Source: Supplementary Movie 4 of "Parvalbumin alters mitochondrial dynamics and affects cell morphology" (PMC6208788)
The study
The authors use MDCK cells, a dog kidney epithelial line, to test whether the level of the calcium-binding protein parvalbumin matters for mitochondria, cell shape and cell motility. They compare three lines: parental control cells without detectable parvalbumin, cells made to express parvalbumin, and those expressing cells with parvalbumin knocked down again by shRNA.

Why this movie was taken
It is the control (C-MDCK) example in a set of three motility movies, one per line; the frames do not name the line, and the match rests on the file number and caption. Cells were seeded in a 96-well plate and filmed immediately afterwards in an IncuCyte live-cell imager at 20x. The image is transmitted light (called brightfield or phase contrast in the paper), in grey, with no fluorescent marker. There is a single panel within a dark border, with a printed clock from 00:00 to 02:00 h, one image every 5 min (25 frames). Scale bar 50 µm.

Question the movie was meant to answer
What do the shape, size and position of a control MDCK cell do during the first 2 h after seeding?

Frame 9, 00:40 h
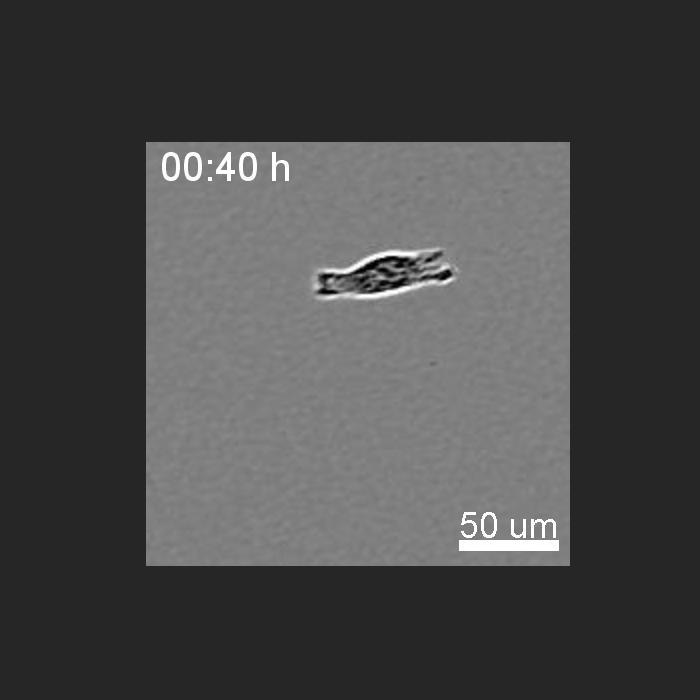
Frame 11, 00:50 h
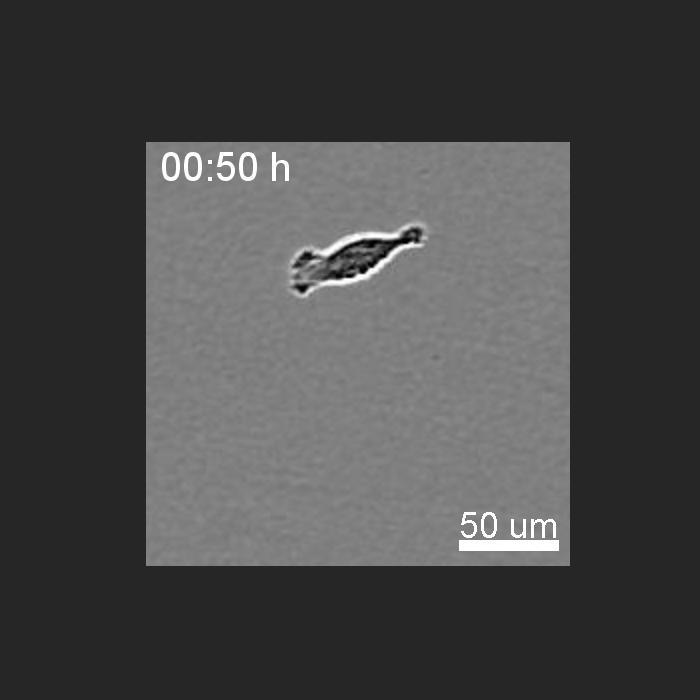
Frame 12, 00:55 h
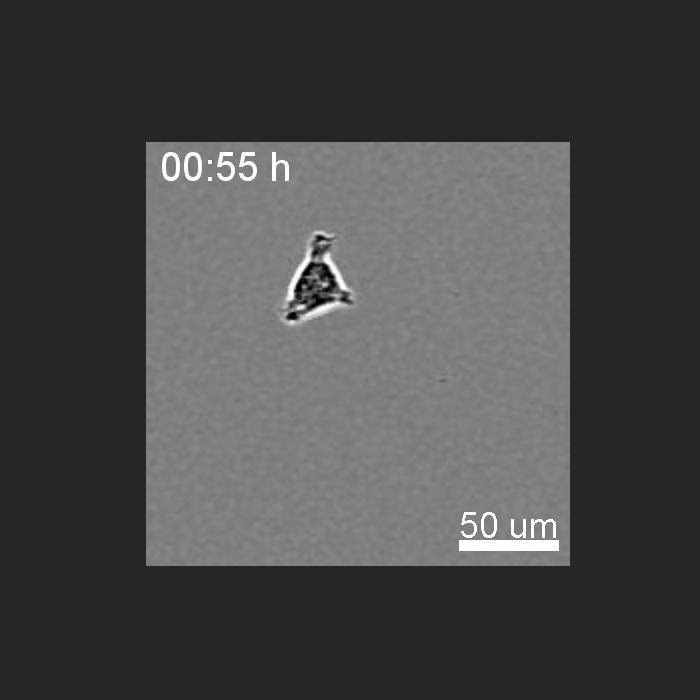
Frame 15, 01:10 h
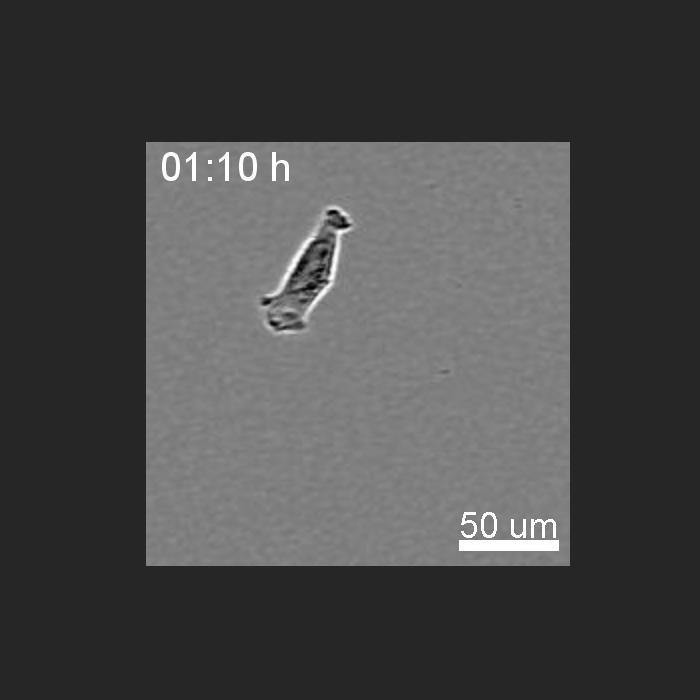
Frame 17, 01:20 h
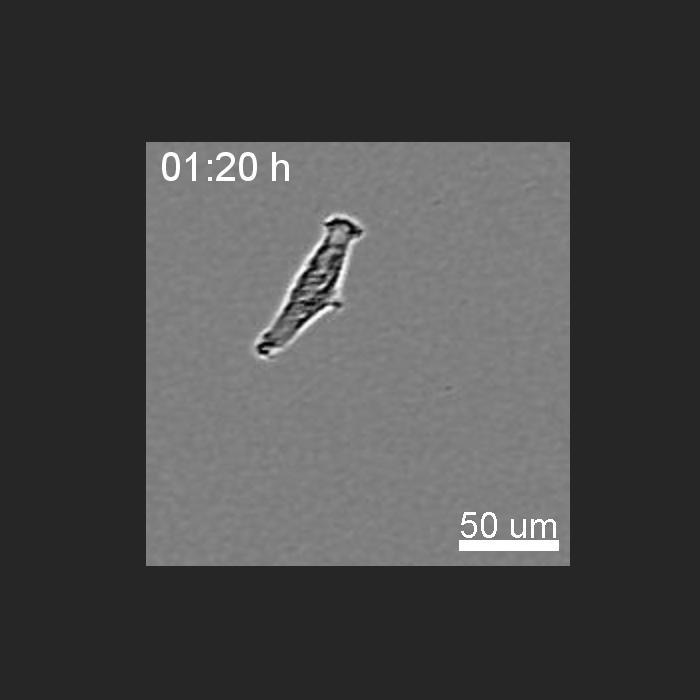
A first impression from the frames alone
Losing an arm is repeatedly followed within 5 min by elongation of what remains. Seen: after the losses by 00:40, 00:55, 01:10, 01:35 and 01:50, the next frame shows the cell longer: about 67 to 78 µm, 45 µm to a wider three-armed shape, about 62 µm toward 80 µm, 80 to 95 µm, and 63 to 98 µm. Often both or all remaining ends push out together; at 00:45 only one does. The notes treat each episode separately. Inference: release may drop membrane tension or free membrane and actin, so protrusion rebounds everywhere. Retraction would then trigger the next protrusion, which keeps the cell reshaping.

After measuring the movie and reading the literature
Cell lengthens after dropping an arm
In one crawling kidney cell, six of seven arm losses or collapses were followed by a longer cell five minutes later, but the cell did not gain more new area than at other times; it mostly lost less.

The test that would settle the proposed mechanism, cutting an arm while imaging tension and Rac, cannot be run on these movies. The test that can be run, whether new area rises after an arm is lost, came out against it.

A control MDCK cell moves by putting out two or three arms and withdrawing them. The first reader saw that it is longer one frame after a loss and proposed that release makes protrusion rebound everywhere. The length part is there: 5 of 5 listed losses, 6 of 7 with two collapses left off the list. It is less striking than it sounds, because the cell lengthens in 17 of 24 steps; five of five is expected 15% of the time, though the gains are large (p about 0.01, events chosen after the fact).

The stage shifts by about 5.5 µm per frame, so I aligned frames to dish specks. In well-aligned frames the cell gains 351 µm² after losses and 369 in quiet steps; it loses 122 against 298. Three thresholds and two alignments agree that gained area is not raised. The lower end advances in 13 of 13 steps, losses or not.

Some measurements favour the reader. The upper end extends more after losses (+5.9 versus −3.9 µm, p=0.016, four versus five steps), and 00:55 to 01:00 is a clean expansion of all three arms. A local or occasional rebound is not excluded. Some go against my own account too: adding the 01:45 collapse raises lost area to 173, and the PV cell shows no drop in lost area (149 versus 151). So I do not claim a quiet spell after each loss. Its gained area is not raised either. The shPV/PV cell lengthens after 2 of 5 drops and is poorly segmented.

The simplest account is the usual crawling cycle of extension and abrupt withdrawal. That is a description of one cell; adhesion, contractility and tension are untested.

The paper passages and figures I viewed show speed, distance, circularity and protrusion area, not this sequence; the supplements are blots and fixed cells. The Fig. 3 '60 min' control still is the frame printed 00:45, so timing is nominal. Protrusion-retraction cycles at both ends (PMC9395190), tension as a brake on protrusion (PMC4900667) and contraction activating Rac opposite (PMC13279283) are published. What is left is a small, ordinary example.

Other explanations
1) General rebound of protrusion from lower tension or freed membrane/actin (the reader's). For: 12→13 gains 593 µm² and loses 5, all three arms growing; up-end p=0.016. Against: gained area not raised (control 351 v 369; PV 146 v 182); correlation of lost area with the next gained area −0.11 to +0.14, PV −0.11; 00:20 fails; the low end does not speed up. Tension and Rac were not imaged, and cutting an arm cannot be run here. About 15%.
2) Redistribution: the same total gain, directed to one surviving end. For: up-end and length gains with unchanged gained area. Not separable from an ordinary cycle at 5 min and n=4–5. About 15%.
3) Selection and regression to the mean. Length correlates −0.51 with the next change; base rate 17 of 24. But the residual after regression still has p=0.014. A contributor, not the whole.
4) Image artefact. Length is immune to jitter and area results hold over thresholds and alignments. Tip values in frames 24-25 are unsafe.
5) Spreading trend after seeding: +2.8 µm per step on average; raises the base rate only.

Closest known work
Nearest opened: PMC9395190, fibroblasts in 3D matrix: states that mesenchymal cells show cycles of protrusion/retraction at both ends with competing protrusions, and a possible stick-slip link. Same kind of cycle; differs in cell type, 3D and force readout.
PMC4900667 (opened): neutrophils; tension is a long-range inhibitor of protrusion, lowering it activates actin assembly. The proposed mechanism, not tested on arm loss.
PMC13279283 (opened): local optogenetic Rho activates Rac at the opposite side; stated as conserved in epithelial cells. Induced, not spontaneous arm loss.
PMC6863396 (opened): membrane tension and rear retraction in 3D; not rebound.
PMC10724141, PMC7265309: abstracts only.
From memory, a lead only: retraction-induced spreading in fibroblasts (W.-T. Chen, about 1979-81); not found.
Left as new: only the step-by-step gained/lost area in one MDCK cell.

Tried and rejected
A refractory spell of low retraction as a general rule: not seen in the PV cell (149 v 151 µm²) and weaker in the control with the 01:45 event. A post-loss drop in gained area: vanishes with firm frames. Unregistered tip positions: jitter up to 12 µm. Maximum-overlap alignment: kept as a sensitivity test, since it biases both areas down. Lag-1 correlation of length changes: −0.15, not more reversing than shuffled lengths (−0.48). Gained/lost area in the shPV/PV movie: alignment often weak (peak about 5) and lamellipodia missed. Not runnable here: arm cutting, tension or Rac imaging, many cells.

